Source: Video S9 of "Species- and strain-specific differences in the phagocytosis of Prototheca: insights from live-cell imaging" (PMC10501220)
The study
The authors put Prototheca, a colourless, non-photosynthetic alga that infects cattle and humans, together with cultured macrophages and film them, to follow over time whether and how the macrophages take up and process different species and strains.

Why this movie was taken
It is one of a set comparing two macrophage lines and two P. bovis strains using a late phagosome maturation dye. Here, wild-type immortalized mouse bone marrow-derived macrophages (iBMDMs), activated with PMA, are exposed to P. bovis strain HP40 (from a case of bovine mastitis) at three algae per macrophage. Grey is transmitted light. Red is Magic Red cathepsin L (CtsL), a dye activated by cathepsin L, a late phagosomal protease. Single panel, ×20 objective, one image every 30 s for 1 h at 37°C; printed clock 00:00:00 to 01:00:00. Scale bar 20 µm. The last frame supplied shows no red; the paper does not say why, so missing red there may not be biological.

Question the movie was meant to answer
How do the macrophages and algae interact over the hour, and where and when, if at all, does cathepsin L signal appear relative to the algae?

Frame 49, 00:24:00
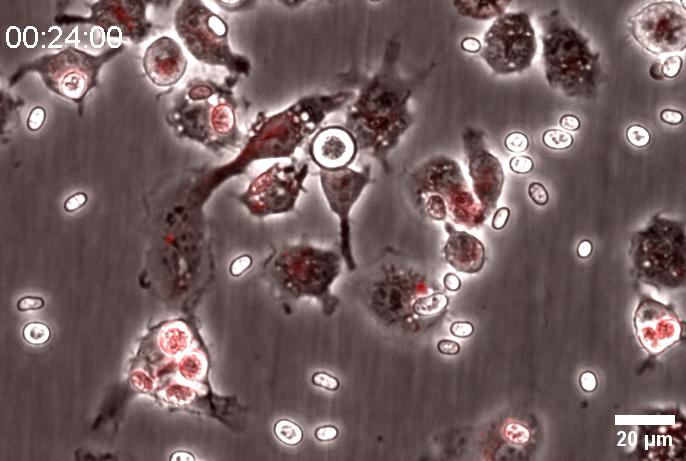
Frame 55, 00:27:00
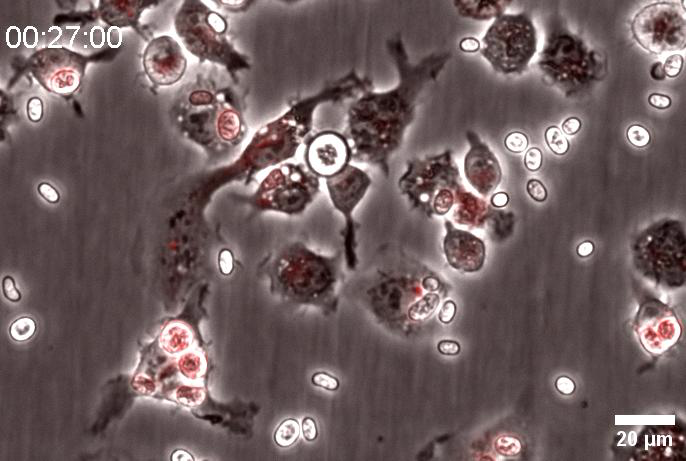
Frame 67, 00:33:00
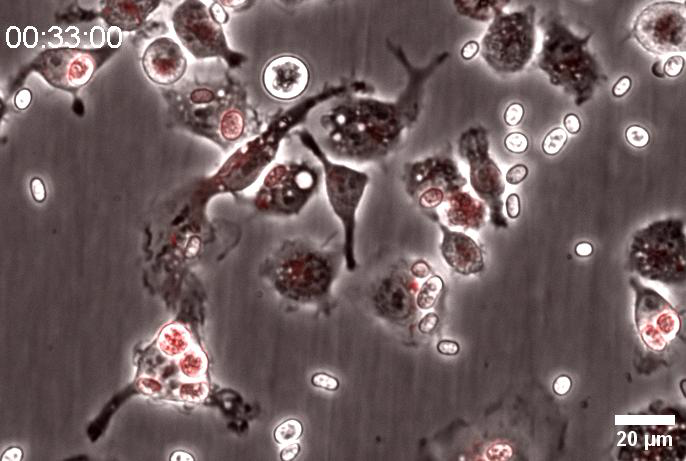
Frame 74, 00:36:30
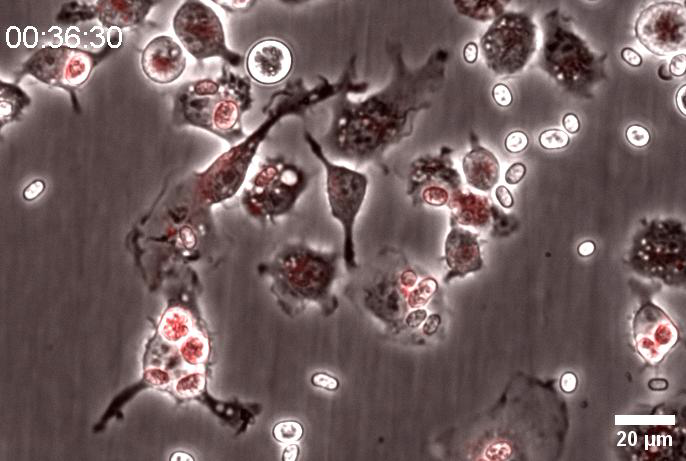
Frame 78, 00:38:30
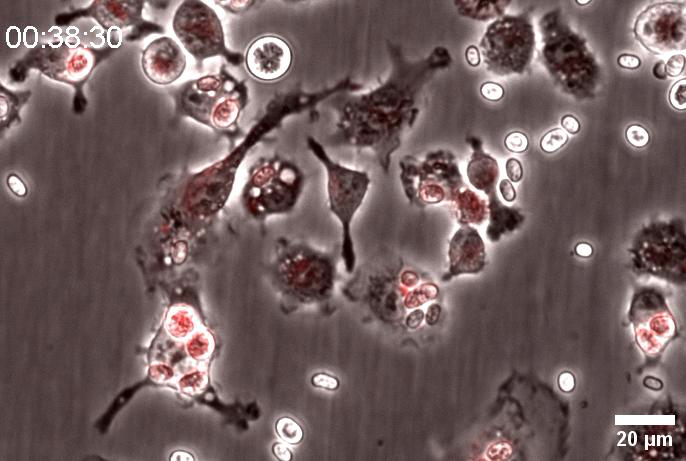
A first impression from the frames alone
Phagosomes in one cell gain protease signal unequally: older meals are labelled while a lower pair stays nearly dark. Seen: at 00:36:30-00:38:30 the first alga and its small neighbour carry clear cathepsin L signal, while two later algae in the same cell carry almost none. Established: lysosome fusion normally follows uptake. Inference: age, position relative to the patch, or a limited lysosome pool could set the order. Because all four meals share one cytoplasm, differences between cells in dye loading cannot explain the contrast. The record ends before the lower pair could catch up.

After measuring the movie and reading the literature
Unequal protease signal among meals in one cell
In one macrophage holding four algae, the two beside a bright lysosome-like spot took up protease signal while two eaten later and lying farther away had little when the colour recording stopped, which fits the known phagosome-to-phagosome differences in maturation speed rather than a new process.

What cannot be decided comes first. The red channel drops to exactly zero at frame 79, sealing was not stained, and the claim rests on one cell with four algae, of which only one dark alga was watched long enough to matter.

The contrast itself is real. In the spiky macrophage near the middle, the first, large alga and a small upper neighbour reach cathepsin L signals of 36 and 40 display units at 38:30, while the two lower algae reach 6 and 10; free algae are at or below zero. Moving the measuring disc does not close the gap.

"Older meals are labelled" holds only as a split between the first two and the last two. The second alga was red within about 5 min, before the first, which needed roughly 10 to 16 min depending on when it sealed. The third had no signal after about 10 min. The fourth was enclosed only 1.5 to 3 min before the colour ends, and was rising slightly.

Position helps partly. The two labelled algae lie beside the cell's one bright spot; the dark ones sit about 11 and 13 um away. That separates the second from the third, which are close in age, but not the first, which waited beside the spot for many minutes.

A limited lysosome pool is weakly supported. The spot dims overall, but was already dim before the first alga rose and recovers at the end. In a second four-alga cell of the same movie the two later meals finish brightest (107 and 76, against 41 and 45), so early meals did not starve later ones there.

Three sister movies each contain a cell with unequal algae. In two, the laggard caught up: S10, where the first pair went from 83 against 26 to 55 against 43, partly because the first faded, and S8, judged by eye. In S7 the late alga was still dark at the end. Two S10 cells that ate a pair together labelled both members, as timing by age would predict.

The source paper reports mean cathepsin L times, about 6.4 min here, and a spread over phagosomes, but I found no within-cell comparison. Elsewhere the phenomenon is established: phagosomes in one macrophage mature at different rates, and those moving faster toward the nucleus fuse faster with lysosomes (opened). I judge this a censored, ordinary example in a new microbe. The cause of the delay is untested.

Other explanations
1) Fixed maturation time alone (25%): sufficient for a4; strained by a1, a2, a3, unless a1 sealed near frame 50 and ordinary scatter is allowed. If the Fig. 3F error bar is an SEM over 90 phagosomes the spread is about 3 min and a3 is about 1 SD late (inference).
2) Limited lysosome pool (15%; can act together). For: the spot falls from 152 (frame 33) to 66 (frame 72) as a1 and a2 gain; in a second four-alga cell non-algal red falls from 69,645 to 1,570. Against: the spot was already at 76 by frame 63, before a1 rose, and is back at 92 at frame 78; in that second cell the two LATER meals end brightest (106.6, 75.8 vs 41.1, 45.3). Bleaching or dye loss contributes (control 22 to 8).
3) Lower pair unsealed or under the cell (10% a3, 30% a4): both phase-dark and carried with the cell to frame 121, but no outside-only stain.
4) Size or optical thickness (15%): a1 and the bright algae of the second cell are large, but a2 is about as small as a3 and bright.
5) Display, clipping or compression (under 5% for the main contrast).

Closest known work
PMC9512794 (opened; Commun Biol 2022): states that phagosomes mature with distinct rates even within the same cell; measures lysosome fusion per phagosome, differing greatly within one cell, and finds faster fusion with faster centripetal transport (40 phagosomes, 22 cells); also plots fusion rate against distance to nucleus. Same: unequal maturation within one macrophage, linked to approach to lysosome-rich regions. Differs: 1 um sensor beads in RAW264.7, FRET and pH readouts. Left as new: only that P. bovis phagosomes show this with a cathepsin L dye.
PMC10501220 (source, opened): pooled CtsL times.
PMC5719076 (not opened, abstract): large phagosomes travel persistently to the nucleus; bears on size and position.
PMC7946854 (not opened, abstract): lysosome fusion drives maturation.

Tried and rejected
I first measured the wrong four-alga cell (lower left), where the late meals end brightest; kept as a within-movie comparison that goes against 'older meals are labelled'. Display clipping (unclipped pixels), disc placement and non-specific algal red (free algae near zero, -3.5 to 4.5 over both movies) do not explain the contrast. One fixed control region in a check (51 to 0) did not follow its moving cell and is not used. The S7 cluster overlaps too much to score. No LAMP1, pH or outside-only stain exists in these movies, so sealing and fusion could not be tested.

